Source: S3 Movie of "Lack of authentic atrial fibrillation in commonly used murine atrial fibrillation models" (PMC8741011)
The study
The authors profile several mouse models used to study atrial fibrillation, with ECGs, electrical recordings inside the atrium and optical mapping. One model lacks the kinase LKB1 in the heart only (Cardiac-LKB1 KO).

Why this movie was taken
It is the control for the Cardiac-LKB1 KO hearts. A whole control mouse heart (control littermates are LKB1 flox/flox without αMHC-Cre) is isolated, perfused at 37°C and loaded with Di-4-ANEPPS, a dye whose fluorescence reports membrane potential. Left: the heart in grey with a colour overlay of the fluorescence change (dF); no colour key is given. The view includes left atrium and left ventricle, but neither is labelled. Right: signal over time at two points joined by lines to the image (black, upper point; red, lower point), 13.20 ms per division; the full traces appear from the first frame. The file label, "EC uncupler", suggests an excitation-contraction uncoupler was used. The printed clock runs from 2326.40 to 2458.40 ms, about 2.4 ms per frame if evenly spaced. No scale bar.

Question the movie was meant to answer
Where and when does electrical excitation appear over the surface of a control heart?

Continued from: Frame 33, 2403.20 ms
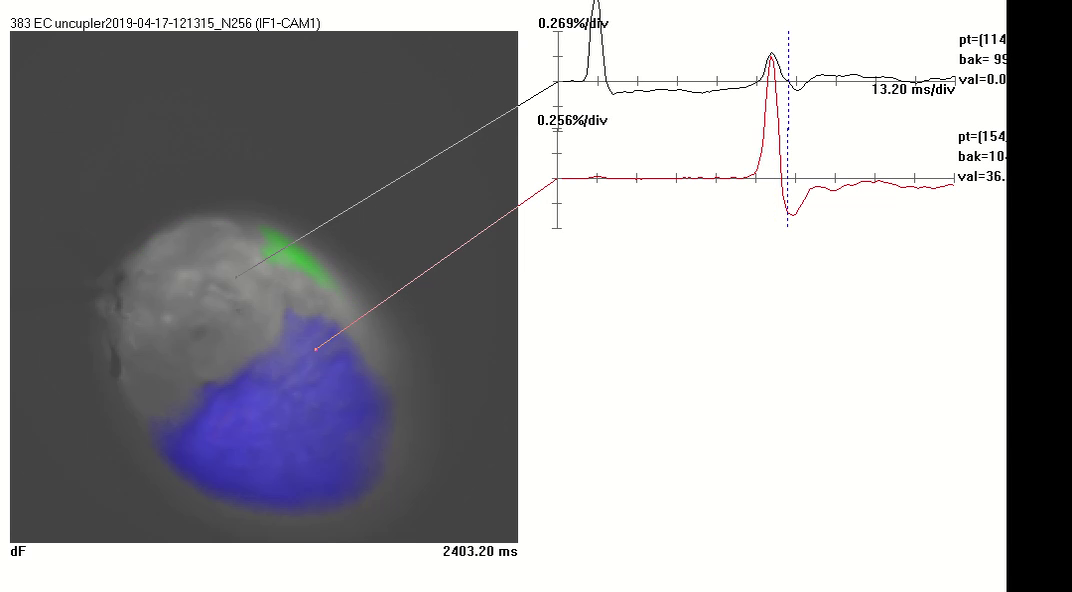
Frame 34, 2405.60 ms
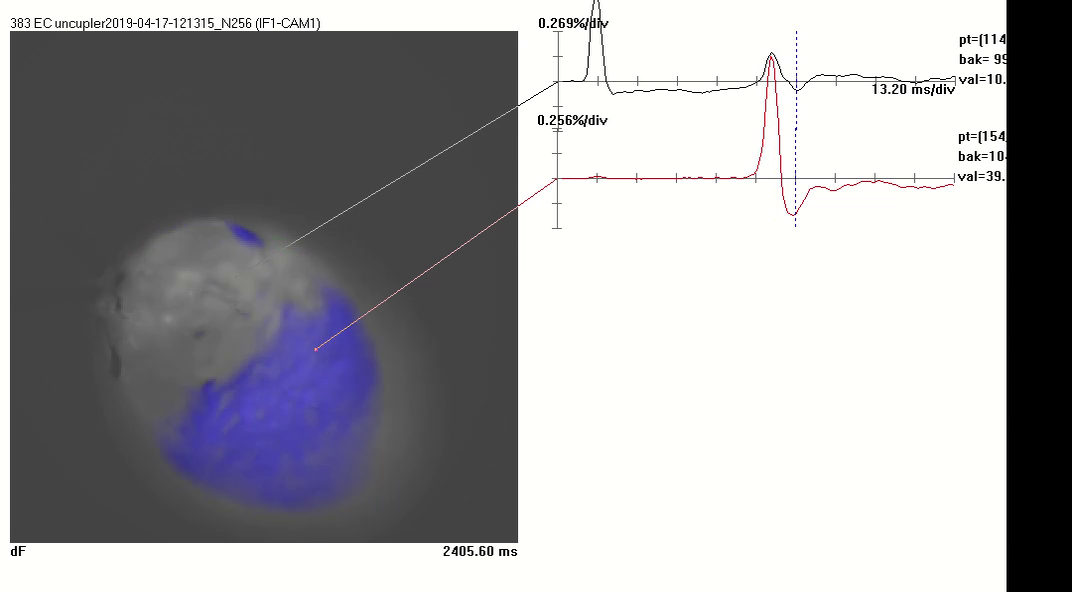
The ventricular surface has completed its upstroke, and its myocytes are probably still depolarized and refractory. The last basal strip has essentially vanished, and no activating patch remains on the ventricular wall. The opposite-signed signal now climbs the lateral margin toward the base while retreating from the apex, following the order in which that tissue fired. This supports an undershoot trailing each upstroke. Myocytes at the lower point barely change (+36 to +39), so the undershoot is near its extreme there, with early repolarization a possible contributor.

Only the strip's lower end turned opposite-signed; its upper part simply faded. That leaves it uncertain whether the upper part was a true late upstroke.

A small opposite-signed spot appears on the adjacent outer atrial rim, and the overlay turns streaky along the dimmer basal zone. Both could reflect slight ventricular contraction beginning 12 ms after the first patch, although a fading signal could also cause the streaks. The upper point's +10 matches its small undershoot, not an atrial beat.

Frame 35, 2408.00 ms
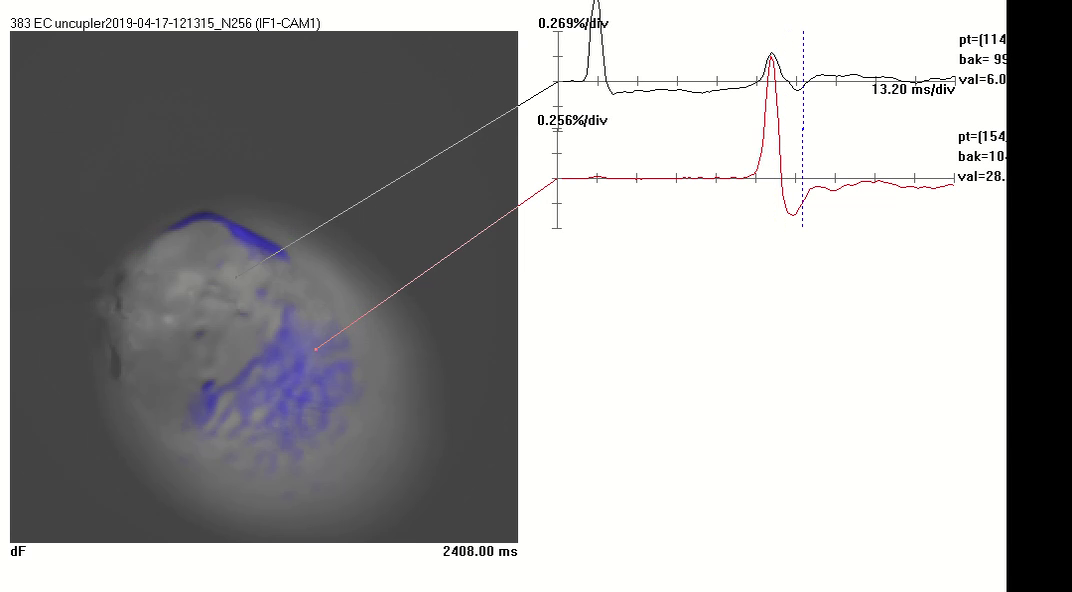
The ventricular myocytes have no new upstroke to show, and the opposite-signed signal that followed their activation is already collapsing. The lower point recovers only from +39 to +28, so this is partly signal falling below the display threshold. Its myocytes are probably still partly depolarized, with early potassium-driven repolarization possible but not measurable here.

The fading does not follow activation order: the late-firing lateral margin loses its signal along with the apex, while streaks persist on the mid-wall and near the atrium. That weakens my claim that a simple undershoot trails each upstroke. The streaks may be surface texture shifting as the ventricle begins to contract weakly.

The outer atrial rim supports movement: its signal strengthens and lengthens along the edge about 14 ms after the first ventricular patch. If the plot is inverted, this is brightening, as expected if ventricular contraction nudges the atrium outward. The upper point's small change (+10 to +6) gives no sign of a new atrial beat.

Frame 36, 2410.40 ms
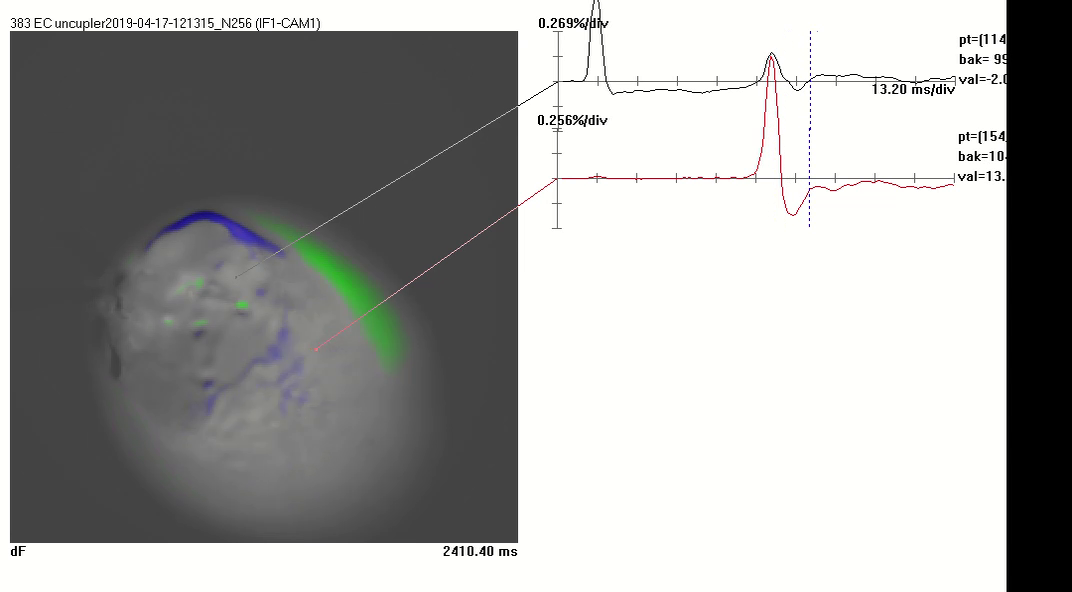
The left ventricle is probably beginning a weak residual contraction, not firing again. Within 2.4 ms, a broad crescent with the same sign as activation appears along its lateral margin, about 17 ms after the first ventricular patch. That delay resembles the roughly 15 ms between atrial excitation and its rim signal, and fits calcium-driven shortening that the uncoupler did not fully block. If the plot is inverted, the crescent is dimming, as expected where the wall withdraws from its edge. A new wave is unlikely: these myocytes should still be refractory, and the lower point continues recovering (+28 to +13) without an upstroke.

The outer atrial rim keeps its opposite sign and lengthens, so the heart may be shifting or tilting toward the atrial side. The small inner atrial spots, of activation sign, are probably moving texture, as the upper point stays near zero (-2). The opposite-signed ventricular signal has retreated to the edge of the dimmer basal zone and a few nearby streaks, so its decay is now real, not mainly a display-threshold effect.

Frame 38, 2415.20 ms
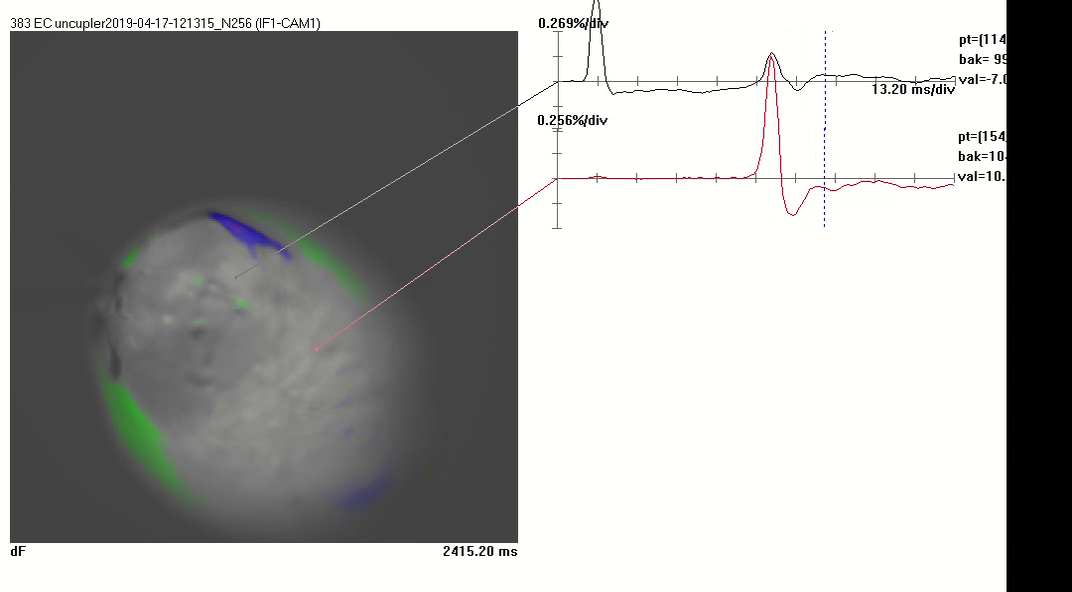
The ventricles are probably still in a weak residual contraction, with the deformation passing from one flank to the other. The left ventricular lateral crescent is still strong at 2412.80 ms, then weakens by 2415.20 ms, as a similar crescent appears and strengthens along the opposite ventricular margin. Near the apical end of the lateral wall, the edge turns opposite-signed. If the plot is inverted, the flanks dim as they withdraw and the apical edge brightens as it moves outward. That fits circumferential shortening narrowing the ventricle, with some twist or tilt, so the simple shift toward the atrium I suggested is incomplete.

A second ventricular wave is unlikely: the crescents hug the edges without crossing the wall between them, and the lower point stays flat (+13, +9, +10).

The atrial rim's opposite-signed signal shrinks toward the ventricle, while the outermost rim turns faintly activation-signed, probably because the atrium is being displaced differently. The upper point only drifts from -2 to -7, with no sign of an atrial beat. The last streaks along the dimmer basal zone disappear, so the post-upstroke signal has largely decayed there.

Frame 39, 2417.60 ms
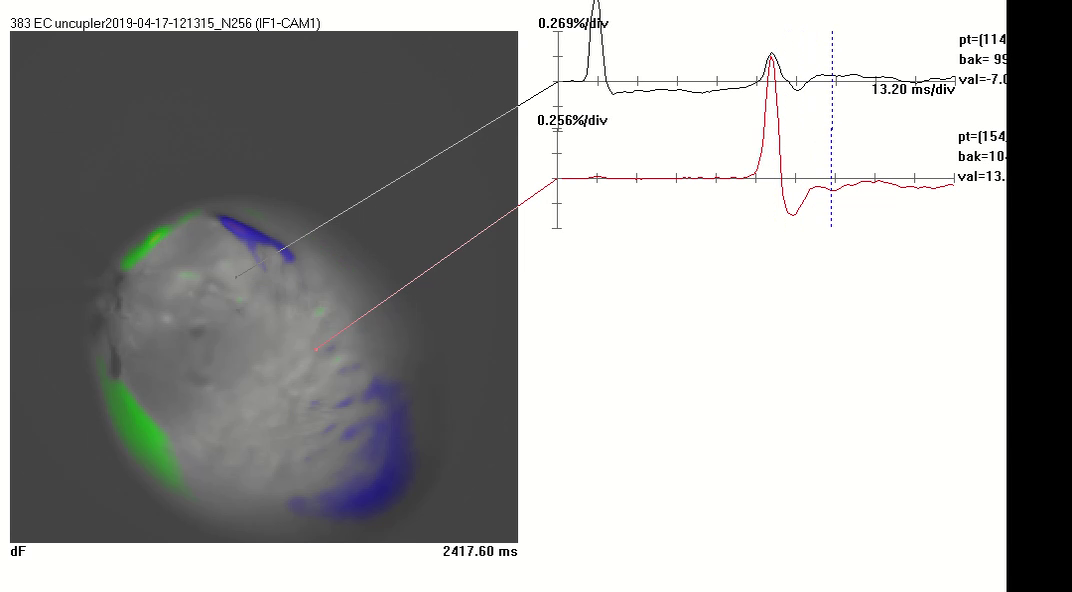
The ventricles are probably still moving in a weak residual contraction, now rocking toward the apical end of the left ventricular lateral wall. Within 2.4 ms, the faint opposite-signed edge there becomes a broad crescent with streaks reaching into the wall, while the more basal lateral crescent disappears. On the far side of the heart, the ventricular flank keeps its activation-sign signal, and the outer atrial rim strengthens sharply. If the plot is inverted, one side brightens as it advances and the other dims as it withdraws. Whole-heart displacement or tilt therefore explains this better than the circumferential narrowing I emphasized, since the flanks no longer change alike.

Apical repolarization, often early in mouse ventricle, could add to the new signal 24 ms after the first ventricular patch, but would not explain the far-side changes.

The atrial rim is unlikely to be firing again: its signal stays at the edge, and the upper point holds at -7. The lower point barely changes (+10 to +13), showing no new ventricular upstroke.

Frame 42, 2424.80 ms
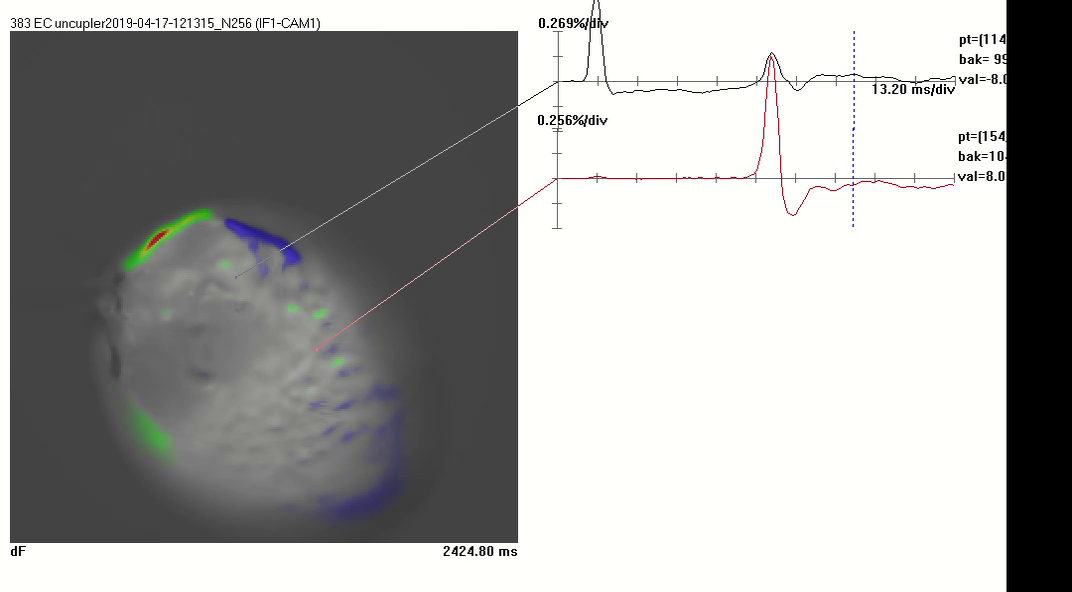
The ventricles are probably settling back from their weak residual movement while the atrium stays displaced. The apical-lateral crescent grows until 2420.00 ms, about 26 ms after the first ventricular patch, then fades. The opposite flank's activation-sign signal shrinks throughout. Partial mechanical recovery fits both changes. A passing repolarization signal could contribute at the apex, but the lower point only eases from +13 to +8, so repolarization cannot be timed here.

The outer atrial rim instead strengthens and lengthens, while the neighbouring segment nearer the upper point keeps its opposite sign. My whole-heart displacement or tilt was therefore too simple, since atrium and ventricle no longer move in step. The ventricular base may still be tugging on the atrium, and spots of both signs near the atrioventricular border suggest local tissue shifting.

A new atrial beat remains unlikely: the earlier wave crossed the atrium in roughly 7 ms, whereas this signal stays on the rim that long and the upper point barely changes (-7 to -8).

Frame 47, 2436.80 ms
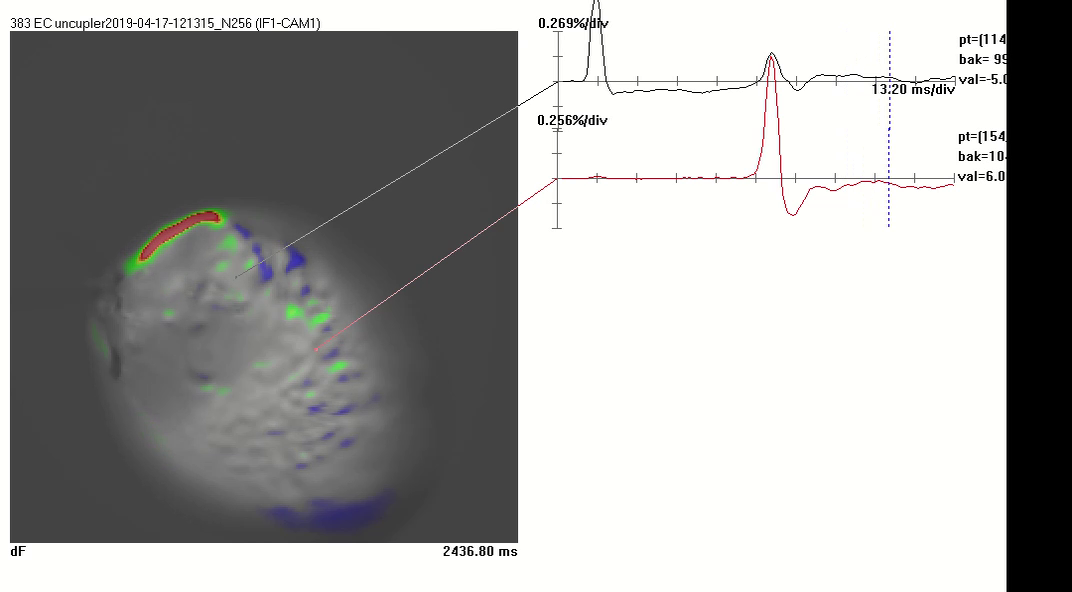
The heart is electrically quiet on this record, but its residual movement has changed direction rather than simply settling. The apical-lateral crescent almost vanishes by 2427.20 ms, and the signal on the opposite flank fades by 2432.00 ms. A separate opposite-signed signal then builds at the presumed apex itself, about 40 ms after the first ventricular patch, while the outer atrial rim climbs to its strongest level yet. I therefore called the settling too early: only the sideways part was ending.

If the plot is inverted, the atrial end dims as it withdraws and the apex brightens as it advances. That fits the heart shifting or lengthening along its long axis, perhaps as the ventricle relaxes. Fixed spots of both signs multiply across the ventricular wall and near the atrioventricular border, as expected if surface texture is moving. Apical repolarization could contribute but would not explain the atrial rim.

The upper point drifts from -8 to -5 and the lower stays between +4 and +8, so neither chamber shows a new upstroke.

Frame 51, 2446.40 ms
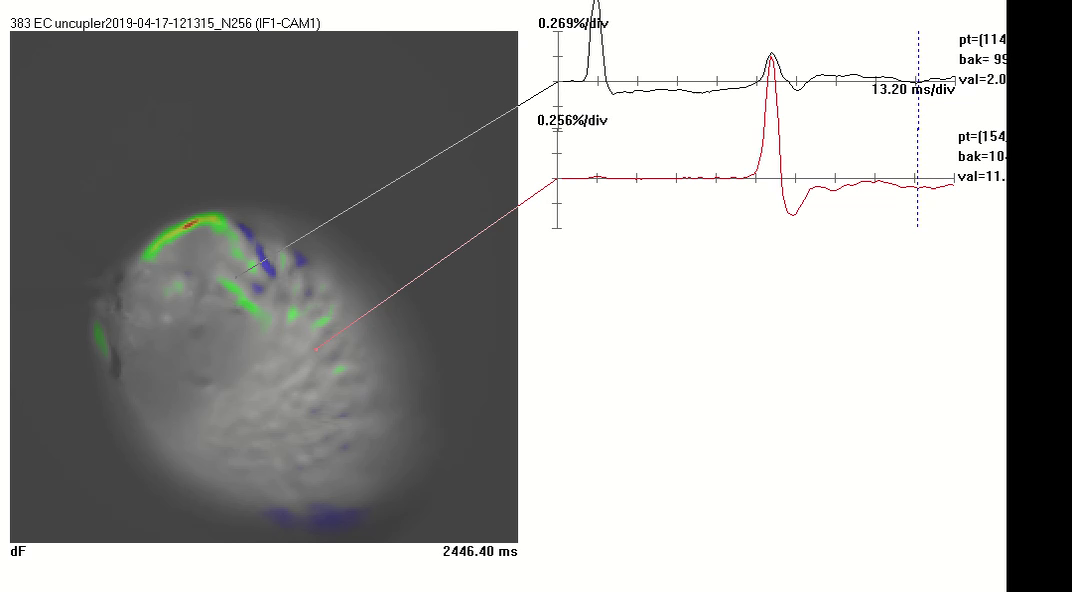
The heart is probably returning from its long-axis shift as residual ventricular contraction relaxes, about 45–53 ms after the first ventricular patch. The outer atrial rim is strong until 2439.20 ms and weakens from 2441.60 ms, while the opposite-signed apical signal shrinks and the fixed spots on the ventricular wall fade. Their joint decline supports linked movement of the two ends of the heart.

The return is uneven. From 2439.20 ms, a narrow activation-sign line emerges between the presumed atrium and ventricle, just beside the upper point, and lengthens until 2446.40 ms, while a small patch of the same sign grows on the heart's far margin below the atrium. The line is probably a fold or auricular edge sliding over the ventricle. A new atrial wave is unlikely: the line stays narrow rather than sweeping across the atrium, and the upper point drifts from -5 to +2, away from the activation direction.

The lower point only eases from +6 to +11, so its myocytes show no new upstroke. Ventricular repolarization may be under way, but motion and signal processing prevent timing it here.

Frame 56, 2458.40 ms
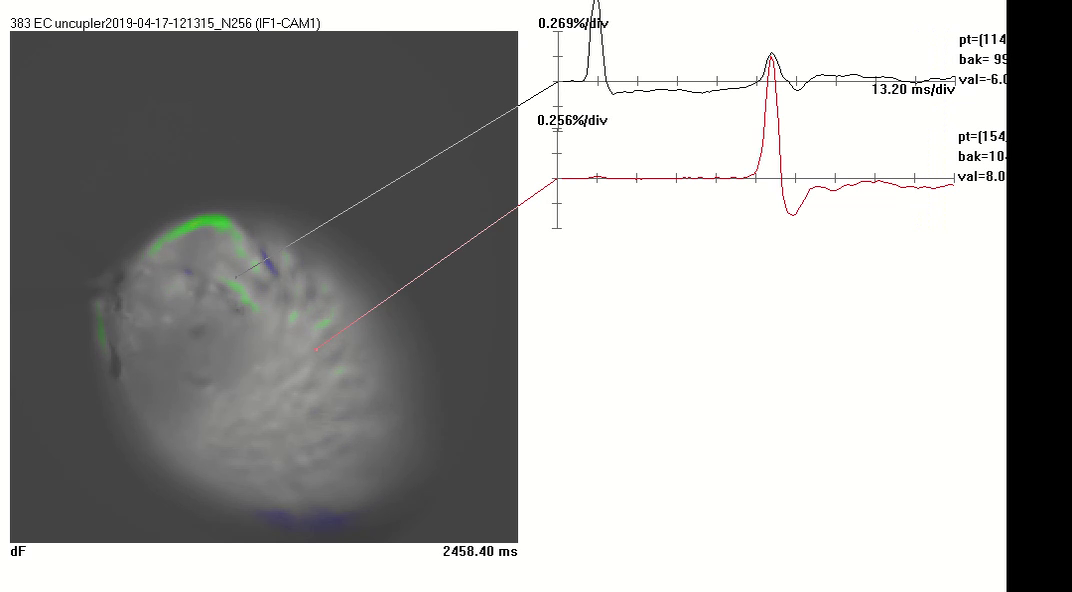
The heart is relaxing back toward its resting position and stays electrically quiet to the end of the record, about 65 ms after the first ventricular patch. The outer atrial rim, the apical signal, the narrow line beside the ventricle and the remaining wall spots all weaken slowly in place. This joint fading fits residual motion subsiding and further argues against a new wave along the line. Recovery is incomplete, since rim and apex still carry signal.

The upper point drifts from +2 to -6, now toward the activation direction, so its earlier opposite drift was weak evidence. It is still far from the -84 of the atrial beat. The lower point eases only from +11 to +8.

No second atrial activation appears within 122 ms of the first, implying a rate below about 490 beats per minute. This control beat thus ran in order: atrium from outer to ventricular side, ventricular activation beginning about 58 ms after atrial onset, consistent with AV conduction, then near-synchronous spread over the ventricles. The surface was free of activation for about 43–46 ms of that interval. One beat cannot show how regular the rhythm was.

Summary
In a mouse heart, fast sodium current and gap junctions carry each impulse through the atria. The AV node delays it, then His-Purkinje fibres distribute it to the ventricles. This control heart starts quiet at 2326.40 ms. Presumed left atrial myocytes activate in patches at 2336.00 ms, and the wave reaches the ventricular-side border by 2343.20 ms. A small atrial pocket fires last, at 2345.60–2348.00 ms. The ventricle shows no activation patch until 2393.60 ms, about 58 ms after the first clear atrial patches, consistent with AV delay and on the long side of isolated mouse PR intervals (47 ± 10 ms, PMC10663365). Activation then appears mid-wall, covers most of the ventricular surface by 2396.00 ms, and is largely over by 2403.20 ms, with a possible basal remnant. The opposite-signed ventricular signal that follows is probably mainly a processing undershoot. Later signals hug edges and stay local, probably reflecting residual contraction and whole-heart movement. No second atrial or ventricular upstroke appears by 2458.40 ms.

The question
For one beat, the movie answers this clearly at the level of chambers, but only partly in finer detail. Excitation appears first over the presumed left atrium (2336.00–2343.20 ms, with a late pocket to 2348.00 ms), moving from its outer side toward the ventricle. After the pause, it appears over the ventricles (2393.60–2400.80 ms), from mid-wall toward flank and base. A dimmer zone between them responds only with the ventricles; its identity is uncertain. Both traces support this order. The upper point's second deflection is probably ventricular light, not another atrial beat. Edge signals at 2376.80, 2415.20 and 2458.40 ms should not be counted as excitation. Sinus origin is not seen here, though in the study's control atrial preparation excitation starts at the sinus node and reaches the left atrium about 8–13 ms later. AV nodal conduction, repolarization and rhythm regularity are not resolved, and LKB1's effect requires the knockout comparison.

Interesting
1. Ventricular breakthrough. A mid-wall patch becomes near-global activation within 2.4 ms, and a fainter separate maximum appears at 2396.00 ms. Purkinje fibres probably excite several sites; I am fairly confident of this, less so that the second maximum is a separate breakthrough, since light scatters. In other mouse hearts the first left ventricular breakthrough is usually apical, and higher in about 30% (PMC7957598). Faster imaging, conduction-system reporters and focal ventricular pacing could test it.

2. Late atrial pocket. A small inner patch, silent during the main wave, fires at 2345.60–2348.00 ms, after the border strip has gone quiet. It could mark slow or curved conduction, or deeper muscle. Confidence is low, from one beat. Repeated beats, pacing from different sites, and histology with connexin staining could show whether the delay is fixed.

3. Residual movement. Rim signals follow atrial excitation by about 15 ms, and ventricular edge signals follow the first patch by about 17 ms, later shifting toward the long axis. Incomplete uncoupling is likely, though the movement pattern is uncertain; even minimal contraction can cause severe artefacts in optical mapping (PMC10952556). Stronger uncoupling, motion tracking and simultaneous ratiometric voltage and calcium imaging could separate contraction, displacement and repolarization.

